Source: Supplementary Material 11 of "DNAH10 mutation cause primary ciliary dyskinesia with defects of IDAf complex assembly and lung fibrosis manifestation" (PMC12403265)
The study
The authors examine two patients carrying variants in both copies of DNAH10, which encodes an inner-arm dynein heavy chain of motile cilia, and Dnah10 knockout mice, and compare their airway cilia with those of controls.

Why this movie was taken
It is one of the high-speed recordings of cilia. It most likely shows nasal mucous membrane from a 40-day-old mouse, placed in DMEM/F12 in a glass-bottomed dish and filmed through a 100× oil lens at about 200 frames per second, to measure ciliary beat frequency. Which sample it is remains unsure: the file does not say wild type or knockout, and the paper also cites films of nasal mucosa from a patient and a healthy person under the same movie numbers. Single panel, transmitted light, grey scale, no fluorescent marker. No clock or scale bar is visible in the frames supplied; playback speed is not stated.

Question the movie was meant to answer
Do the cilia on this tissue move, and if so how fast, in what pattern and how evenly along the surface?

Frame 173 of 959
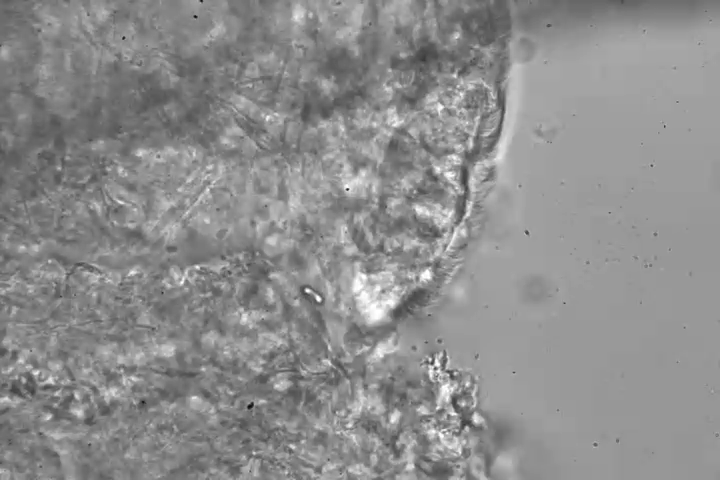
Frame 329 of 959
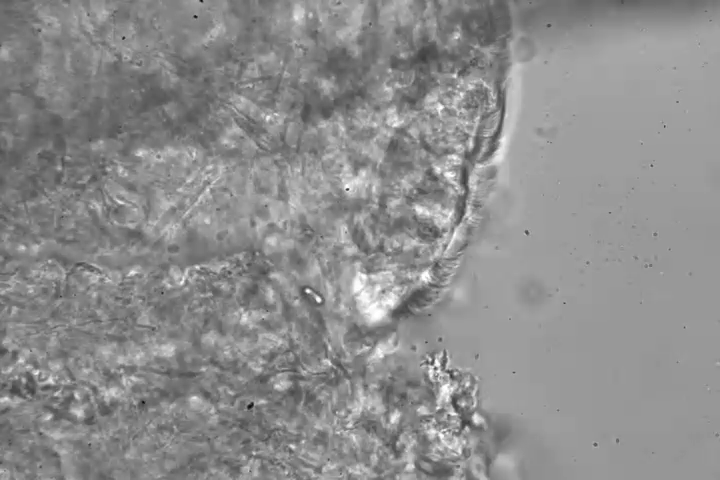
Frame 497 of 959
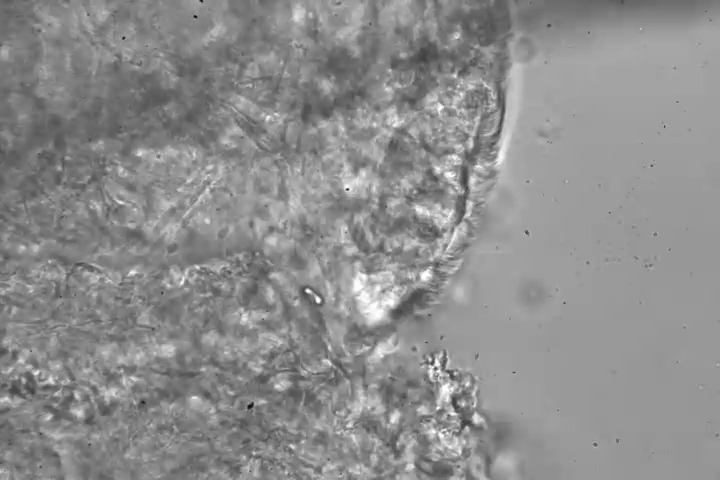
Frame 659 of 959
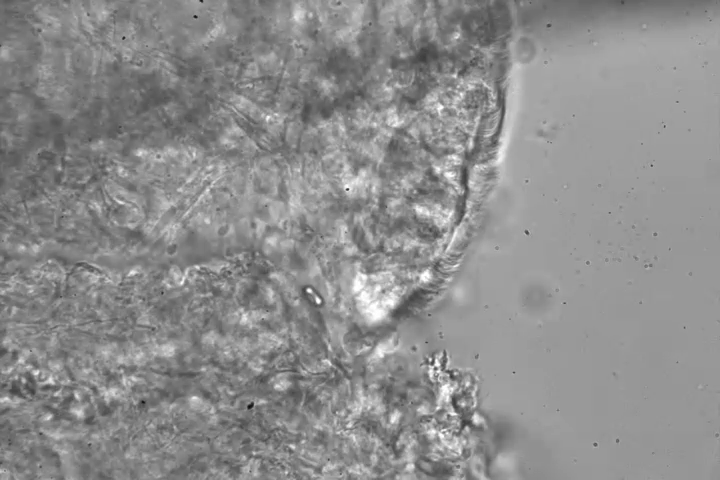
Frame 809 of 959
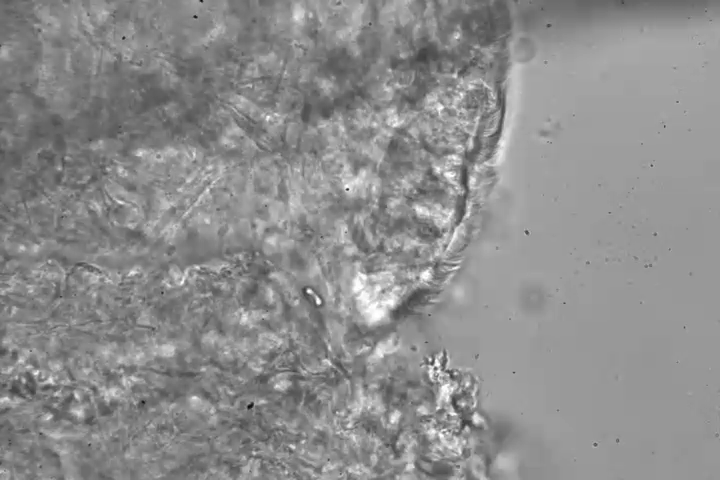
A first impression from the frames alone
Neighbouring patches run near 2:1 in rate, but their relative phase wanders. The noted timings give 61 frames per middle cycle (53 to 907, 14 intervals). The bundle takes about 118 frames (57 to 885, counted as 7 cycles), a ratio of about 1.94. In the kymograph the upper bright band undulates about half as often as the outer streaks repeat. Measured against the middle beat, with two fast cycles removed per slow cycle, the bundle's extremes shift from about +0.06 to -0.77 fast cycles by frame 745, then to about -0.46 at frame 885. A rigidly locked subharmonic would hold one phase. Loose or intermittent hydrodynamic entrainment, with the slow cilia completing one stroke per two neighbouring pushes, or two independent rates that are close to 2:1 by chance, would both fit. The phase drift weakens the simple locking idea, but hand-read extremes carry errors of perhaps 10 frames or more and one bundle cycle was not timed.

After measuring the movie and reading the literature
Neighbouring cilia patches beat near 2:1, coupling unproven
In one movie, a bundle of cilia completes roughly one stroke for every two strokes of the cilia right beside it, but with about seven slow strokes and a timing measure that depends on the edge chosen, nothing shows that one patch drives the other.

First, what is missing: the test of coupling (changed viscosity, or a longer uncompressed film) could not be run, and all that follows is one pair of patches in one movie, seven or eight slow strokes.

Cilia along this tissue edge do not beat at one rate. A hooked bundle swings once every 116-120 frames; the strip touching it beats about every 61-62, cilia further down about every 64-66, and the lowest patch more slowly again. The first reader's rates are real. The fast strip is not a slow stroke seen twice, since its images match equally well after one cycle and after two.

The ratio is local and approximate: 1.90 by phase, 1.95 by timing strokes beside the bundle, 1.77 further along. Two parts of the 'middle' do not keep phase with each other (R 0.14), so there is no single middle oscillator.

Whole-patch phase wanders by about 0.65 fast cycle and partly returns, much as read by hand. Timing one bundle edge gives a shift of up to 0.34-0.53. A second edge, a few pixels away, stays within about 0.2 for six slow strokes in all four pairings. That second result speaks against a robust wander, and leaves room for locking. The bundle changes shape as it moves, so its phase is uncertain by about the size of the effect.

For coupling, the doubled-phase control within the bundle scores 0.79 and an injected lock 0.99, while the bundle against its neighbour scores 0.22-0.24, as surrogates do (p=0.51). The farther strips score higher, 0.44-0.48, and one of four surrogate tests was positive (M2, p=0.003), but there the rate changes ran in opposition and the ratio was 1.77. A flat later stretch is the best hint of intermittent locking; simulated independent pairs give one in 8-39% of runs. I therefore favour independent rates near two by chance, and regard weak entrainment as undecided.

Patches of differing rate are already known: in zebrafish nose they match single cells, with local synchrony only, and Volvox shows groups of differing frequency separated by phase defects. The companion movie is patchy too, though its ratios may include harmonics; the other two could not be tested. The source paper's Fig. 4 gives mean frequency and one kymograph per genotype; Supplementary Materials 3 and 4 were left unopened. At 200 fps the rates would suit the knockout, but the file does not say which sample it is.

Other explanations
1. Weak or intermittent 2:1 entrainment by flow or contact (about 17%). For: edge 2 holds phase for 6 cycles (4 of 4 windows); ratio closest to 2 at the contact; edge 1 flat in frames about 410-890. Against: M1 R 0.22, p=0.51; R higher for strips further away; Hilbert plateaus half a cycle apart, not at one preferred phase. 
2. Strict subharmonic lock (about 3%). For: edge 2 alone. Against: M1 R 0.22 against 0.79 for the doubled-phase control, ratio 1.90 by Hilbert phase. 
3. Harmonic artefact, one oscillator counted twice (about 5%). For: the bundle's own second harmonic lies at 16.6 and rows 180-190 mix both. Against: equal repeats at 62 and 124 frames in M1; M1 has its own harmonic at 31.0, half of which is 15.5 and not 16.5. 
4. Wander produced largely by measurement (about 50%, compatible with any of the above). For: moving the edge a few pixels removes the net drift; weak spot signal in frames 240-400. Against: whole-patch phase repeats to about 0.03 under pixel resampling, which cannot remove a shared change of stroke shape.

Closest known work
Nearest: PMC9940908 (opened, passages), zebrafish nose: heterogeneous beat rate in stable frequency patches, an individual cell's rate matching its patch, synchrony only local. Same: side-by-side patches of different rate. Differs: healthy fish; no 2:1 pair in the passages read. Left as new: only one adjacent mammalian pair near 2:1, of unproven meaning. 
PMC4528573 (opened, passages), Volvox: phase-locked groups of different frequency, defects and double spectral peaks between them; in the model, locking up to about 6% detuning. Differs: near 1:1. 
PMC3973360 (opened, passages), Chlamydomonas: 1:1 locking with stochastic slips. 
PMC10394421 (opened, passages): airway beat-frequency maps, no phase ratios in passages read. 
PMC5156917 (not opened; search abstract): high-order mode-locking of driven inner-ear hair bundles; same idea, different organelle. 
Ten searches brought up no paper on 2:1 locking between airway cilia patches; absence from the search is weak evidence.

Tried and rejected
Strict lock in whole-patch phase (R 0.22 against 0.79-0.99 controls). Fast rate as a doubled slow beat. Compression pulses as the source of either rate. M2 surrogate p=0.003 as proof of coupling: residuals opposed, ratio 1.77, one of four tests. Extra fast peak at frame 321, absent with a narrower band and other windows, where that stretch shows long intervals of 64-94 frames instead. A fourth bundle-edge window gave erratic maxima and was discarded; a third was timed but not phase-tested. A first version of the timing script failed.

